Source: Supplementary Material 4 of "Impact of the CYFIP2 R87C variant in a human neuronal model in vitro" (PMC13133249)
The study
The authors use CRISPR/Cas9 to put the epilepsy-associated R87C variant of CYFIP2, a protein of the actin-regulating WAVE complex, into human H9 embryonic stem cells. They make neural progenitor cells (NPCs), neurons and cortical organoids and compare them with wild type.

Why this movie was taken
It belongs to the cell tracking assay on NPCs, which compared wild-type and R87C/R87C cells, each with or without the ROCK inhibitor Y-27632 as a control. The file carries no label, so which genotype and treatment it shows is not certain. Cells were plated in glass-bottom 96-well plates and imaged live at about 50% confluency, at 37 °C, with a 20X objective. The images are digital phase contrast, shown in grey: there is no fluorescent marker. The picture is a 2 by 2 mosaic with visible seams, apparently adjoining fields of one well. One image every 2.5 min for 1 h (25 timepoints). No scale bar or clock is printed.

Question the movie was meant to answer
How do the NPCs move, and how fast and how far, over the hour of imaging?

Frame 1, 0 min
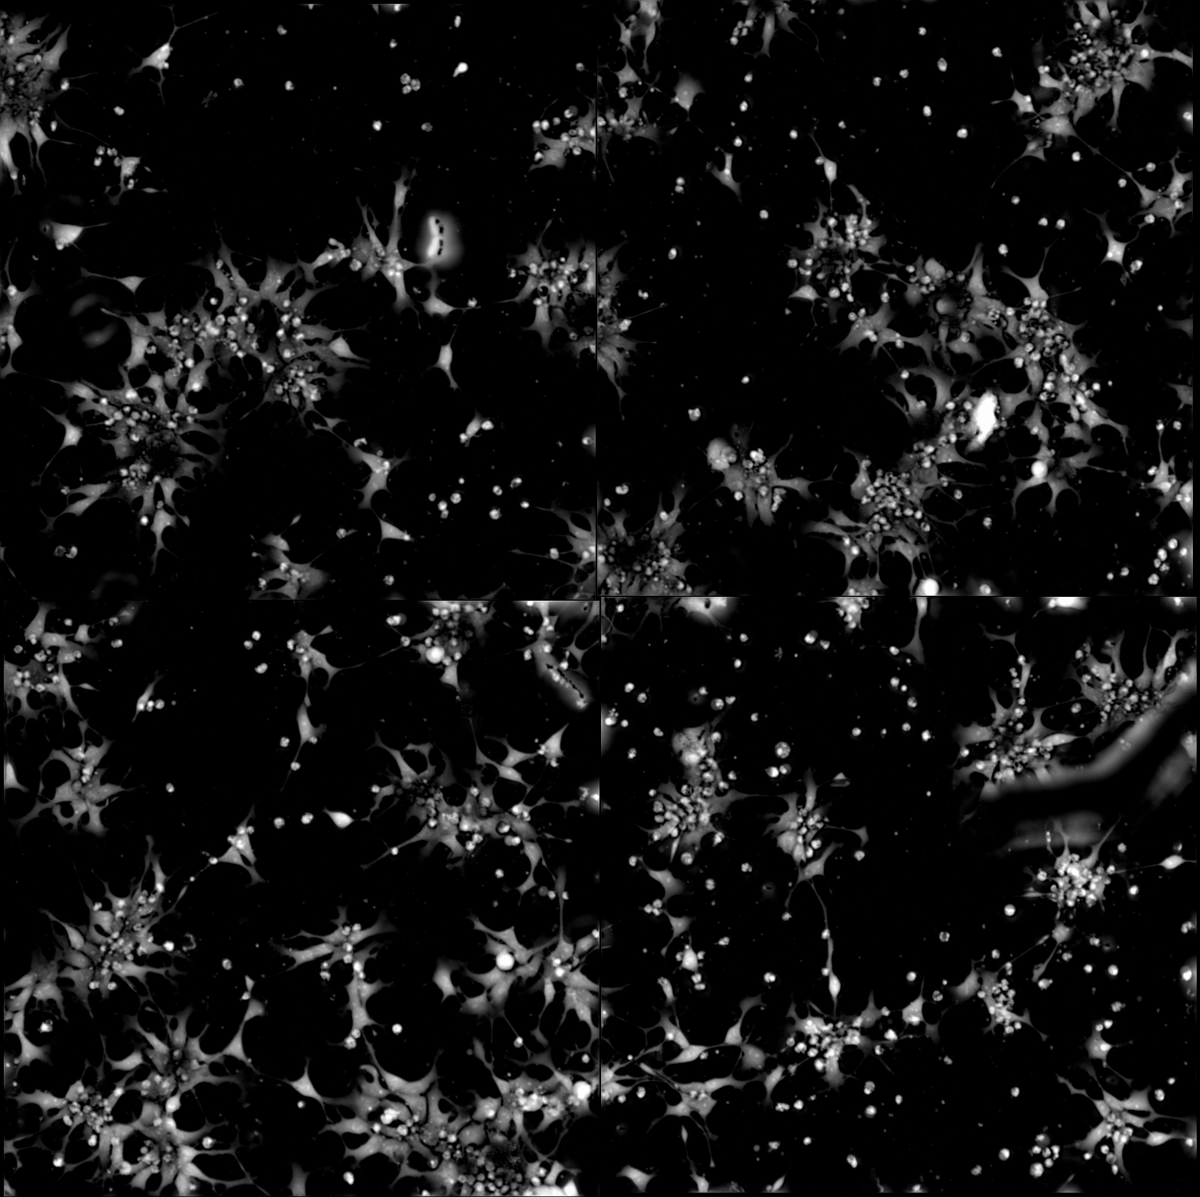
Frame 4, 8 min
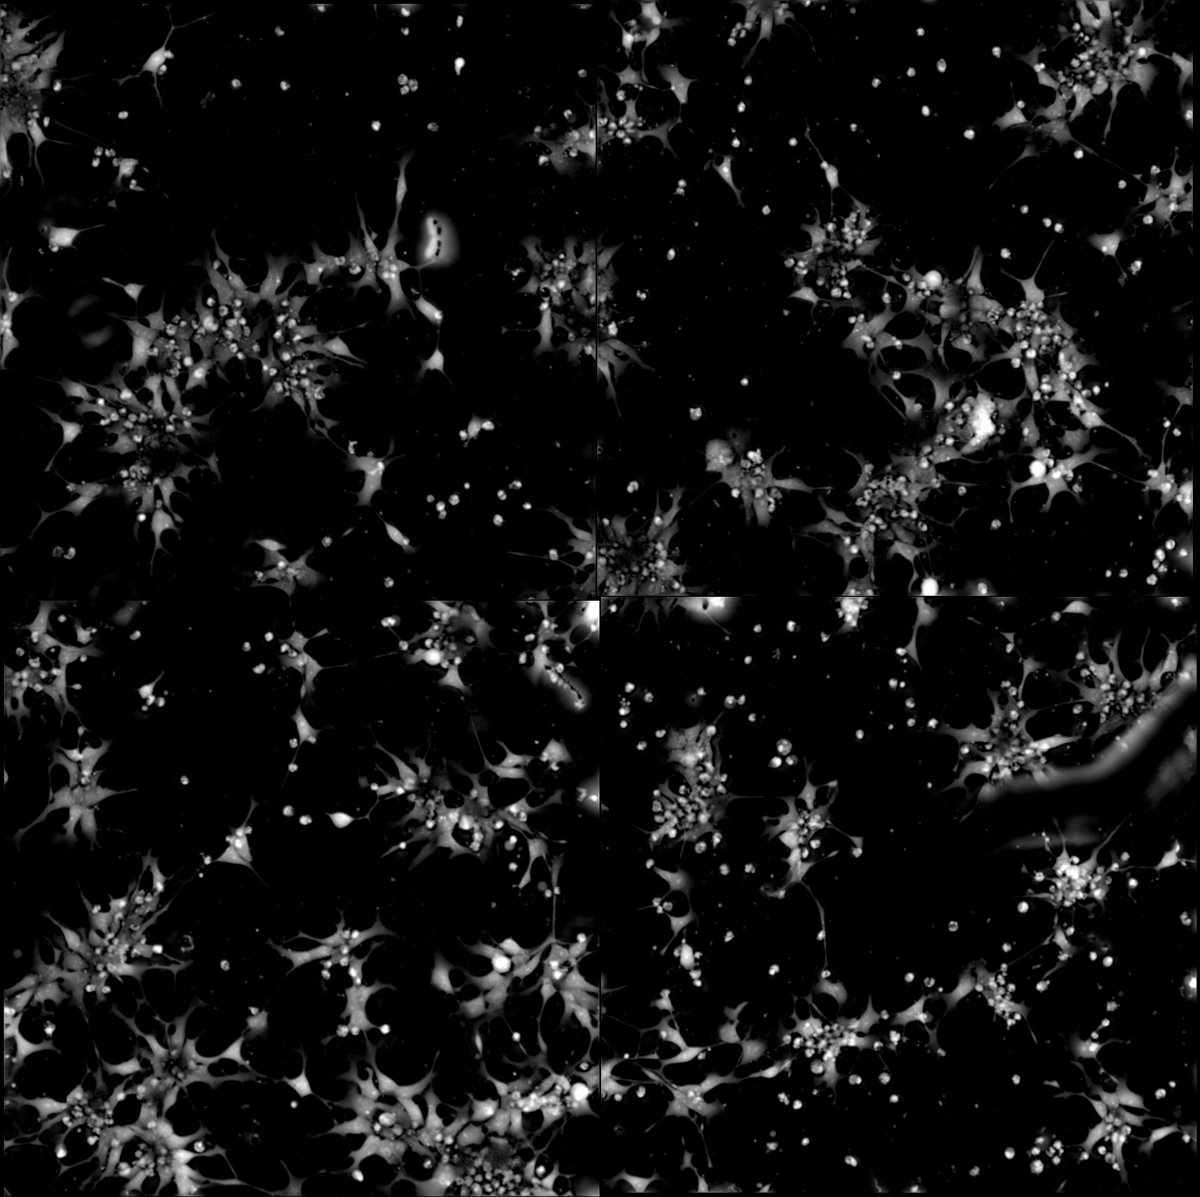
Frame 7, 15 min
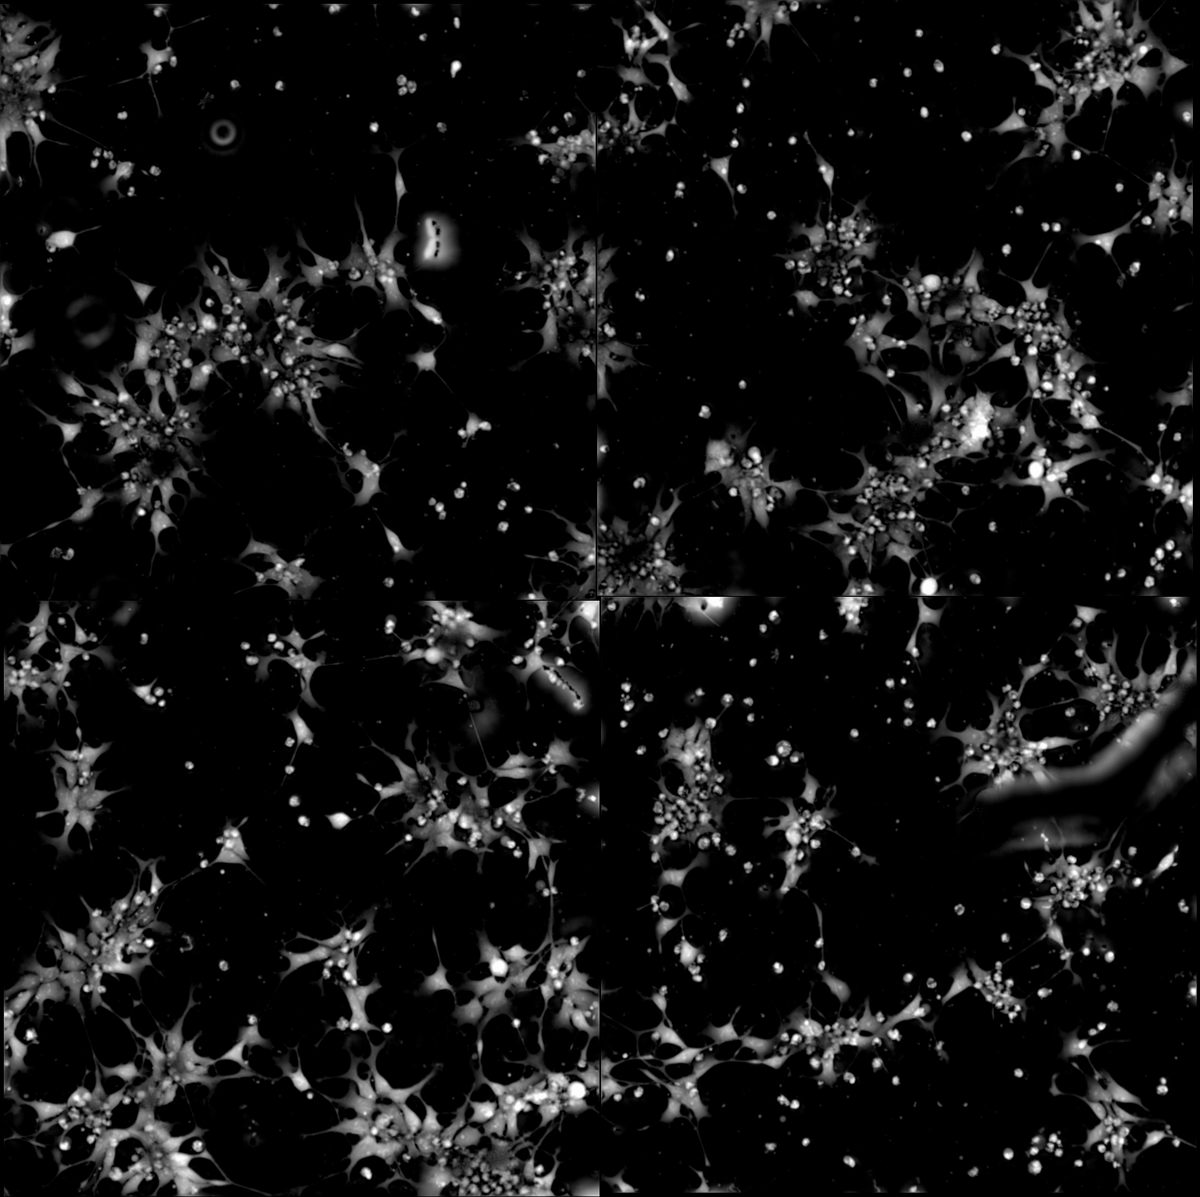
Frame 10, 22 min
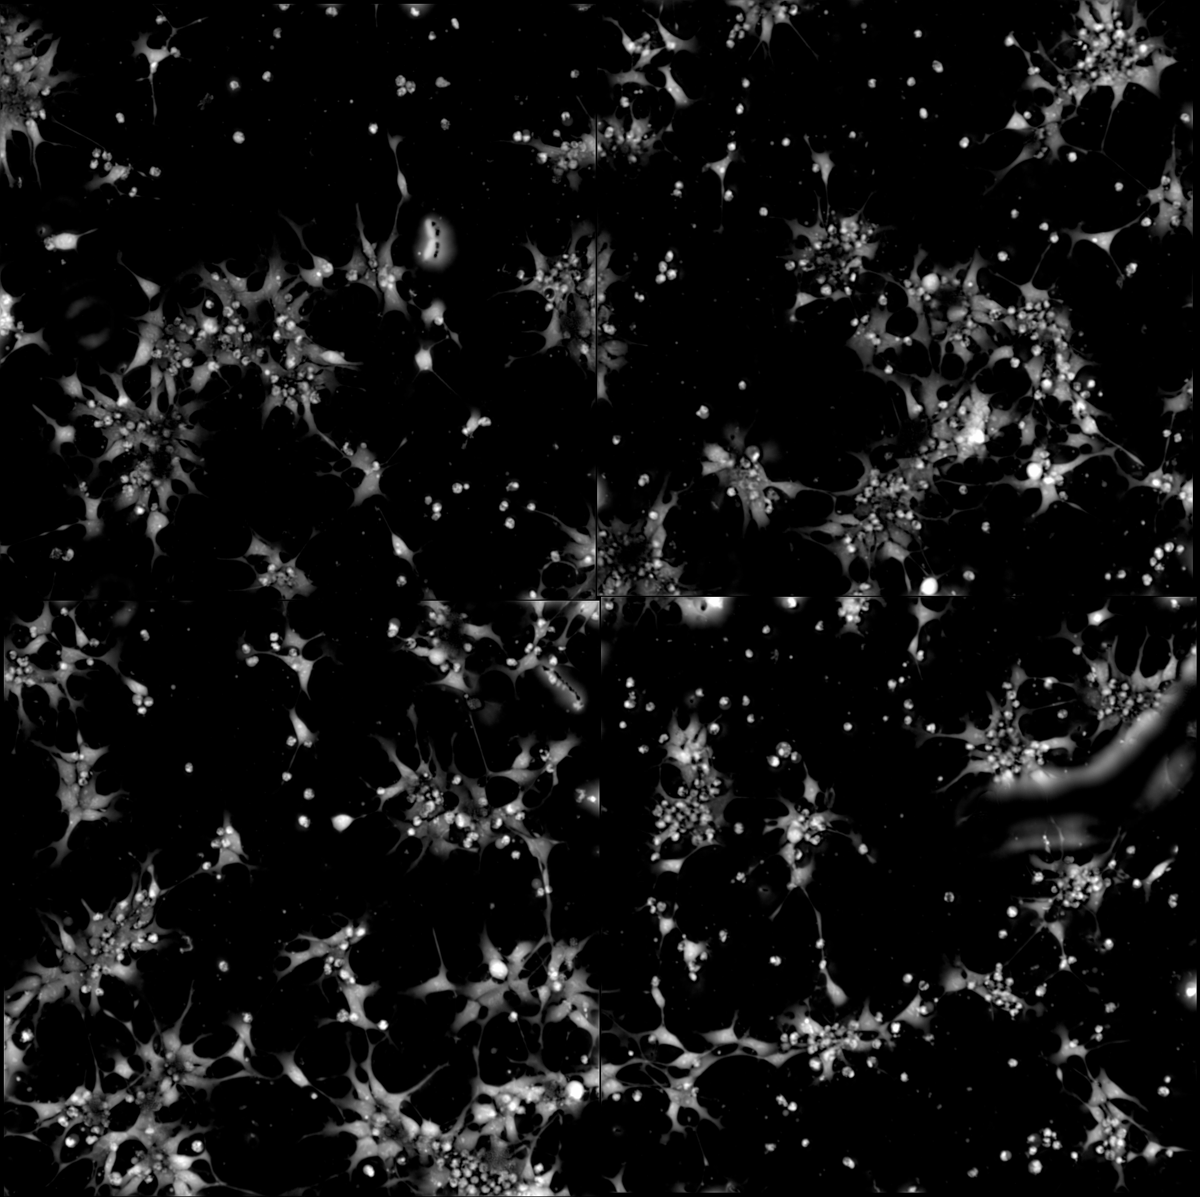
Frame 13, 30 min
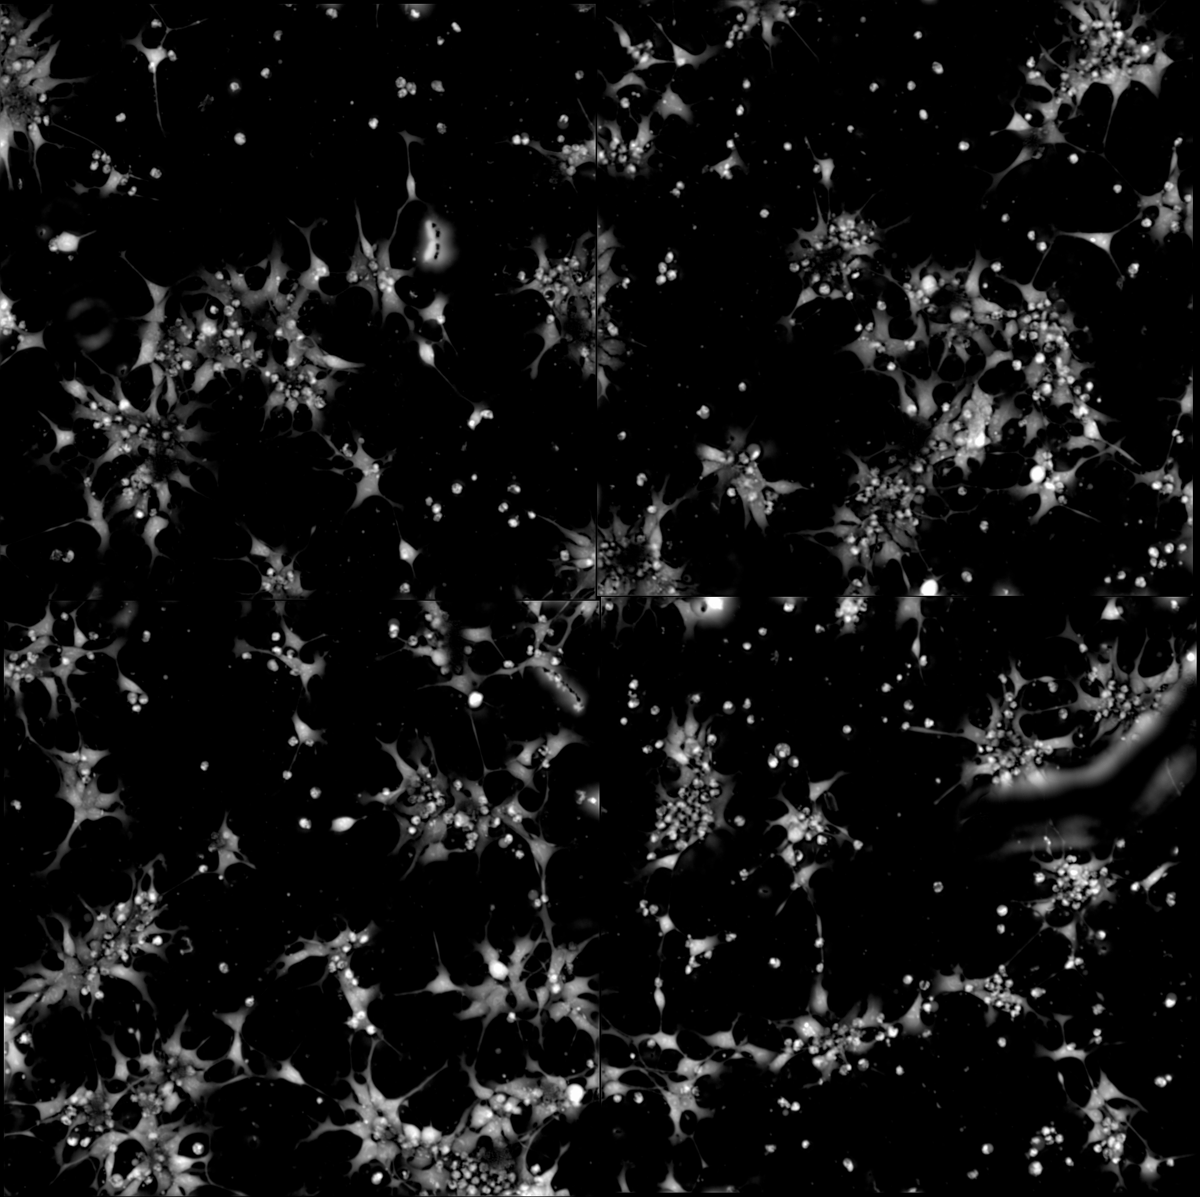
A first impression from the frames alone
Islands become steadily more stellate over the hour, so the culture may not be at steady state. At the start these islands have broad, fairly filled margins. By 50-60 min their rim cells stand out as separate radial arms with smooth concave arcs and rounded cell-free gaps between them. The notes describe single cells trading shapes back and forth, but the contact sheets suggest a net direction. Concave arcs pinned at adhesive tips are known to reflect line tension between anchors. The drift could be a continuing response to recent drug addition, to plating or to transfer to the stage, or a loss of cell-cell cohesion. If so, a one-hour speed average would mix a transient with baseline motility.

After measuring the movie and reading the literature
Cell islands reshape but do not become starrier
Clusters of human neural progenitor cells keep trading arms and gaps over an hour, but by outline length per area only one of seven measured clusters in this movie, and none of the four movies as a whole, became more star-shaped.

Two tests the wider claim needs are missing: I did not measure cell speed against time, and no recording starts at a known delay after plating or drug. What I can judge is shape.

The reader saw islands of neural progenitors open from filled margins into radial arms with round gaps, and suspected a culture still settling. The arms, concave arcs and gaps are real, but the star-shaped island has them already in the first frame, and they open, merge and close throughout.

Across the whole mosaic there is no stellate drift. Perimeter per area changes by -1.2% and the thin-process fraction by -2.6%; indentations at small scale fall by 6.7%. Perimeter per area and thin fraction do detect an imposed case: filling one quadrant's margins by an amount shrinking from 4 px to zero raises them by 33% and 57%. Solidity and holes missed that case, so I do not lean on them. Focus and brightness change by under 1%.

In seven windows, perimeter per area rises by more than 1% in one, the star island. That island also loses solidity (0.535 to 0.470). The lobed island below goes the other way in perimeter per area (-15%), thin processes (-21%) and tips (42 to 30), although its solidity falls too (-4%, or -13% at the brighter threshold). Of 40 significant shape trends, uncorrected, 15 favour the claim and 25 oppose it. So islands do drift in shape, but not in one direction.

Whole-field perimeter per area falls in all four movies (-1.2 to -7.9%) at threshold 35. Against my reading, enclosed gaps grow in the main movie at two of three thresholds, a looser hole measure rises in four of four, and the concave share of contours rises in MOESM1. After registration, turnover falls by about 10% in two main quadrants and by 6% or less in the others. Weak settling is therefore not excluded, though it would shorten outlines rather than sharpen them.

I favour ordinary rim remodelling with no net stellate direction (about 75%). Its cause is untested. A drug response or loss of cohesion is unsupported, since pieces become fewer, and the file's identity as untreated R87C rests on the supplement's order alone. Line tension could explain concave edges in general, but no force, actin or adhesion is imaged.

The paper plots hour-averaged track measures and does not discuss island shape over time in what I read. The nearest work opened, on tension-shaped arcs in single cells, concerns static form. Nothing is left as new.

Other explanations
1. Slight settling of the culture after plating, drug or transfer. For: perimeter at threshold 35 falls in 4 of 4 movies (-3.6 to -4.8%) and component number falls in 4 of 4; main area -3.6%; in main quadrant 0 registered frame difference falls 0.189 to 0.168 and correlation rises 0.841 to 0.880 (rho 0.66), turnover falls about 10% in two quadrants (0.219 to 0.198, 0.233 to 0.207) and in MOESM3 quadrant 0 (0.277 to 0.211, rho -0.70). Against: turnover in the other two main quadrants is 0.218 to 0.218 and 0.209 to 0.197; area rises 3.6% in MOESM1 and is flat in MOESM3; at threshold 60 perimeter rises in MOESM1 and MOESM2. The direction is smoother, not starrier. Speed over time was not measured. About 15%.
2. Response to Y-27632 or loss of cohesion. Against: pieces become fewer (98.6 to 90.8), no stellate trend. Untested: drug timing and file identity. About 3%.
3. Focus, brightness or thresholding of dim bridges. For: main enclosed-gap trend depends on threshold; MOESM1 mask intensity +8.1%. Against: main focus and intensity change under 1%. About 7%, for gap changes only.
4. Line tension between adhesions: possible for the static arcs; no force, actin or adhesion is imaged. Untested and not an account of a trend.

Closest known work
Nearest: PMC8391736 (opened): circular invaginated actin arcs set by line and surface tension in single U2OS cells on micropatterns. Same: concave contours. Differs: single cells, patterned substrate, stained actin; no hour-scale drift of islands.
PMC10482382 (opened): actin cables at concave and adhesions at convex edges of MDCK colonies; no stellate drift.
PMC2820554 (opened): Y-27632 disrupts mouse ES colonies over 24-96 h; other cells and time scale, and no dispersal seen here.
Searches 27-30, 33, 34 (titles and abstracts) gave no hour-scale stellate drift of NPC islands. Left as new: nothing, as the culture-wide drift is not seen.

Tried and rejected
Solidity and hole fraction as evidence of no change (blind to the positive control). Window hole measure (includes background enclosed by window edges). Unregistered frame difference, 7.7 to 5.8, as evidence of slowing: much weaker after registration, though not zero. Single-threshold gap conclusions. Curvature as tension (no force data). A check timed out with no result; rerun as checks. Not run: gap test against surrogates, per-island measurement of sister movies, cell speed against time.

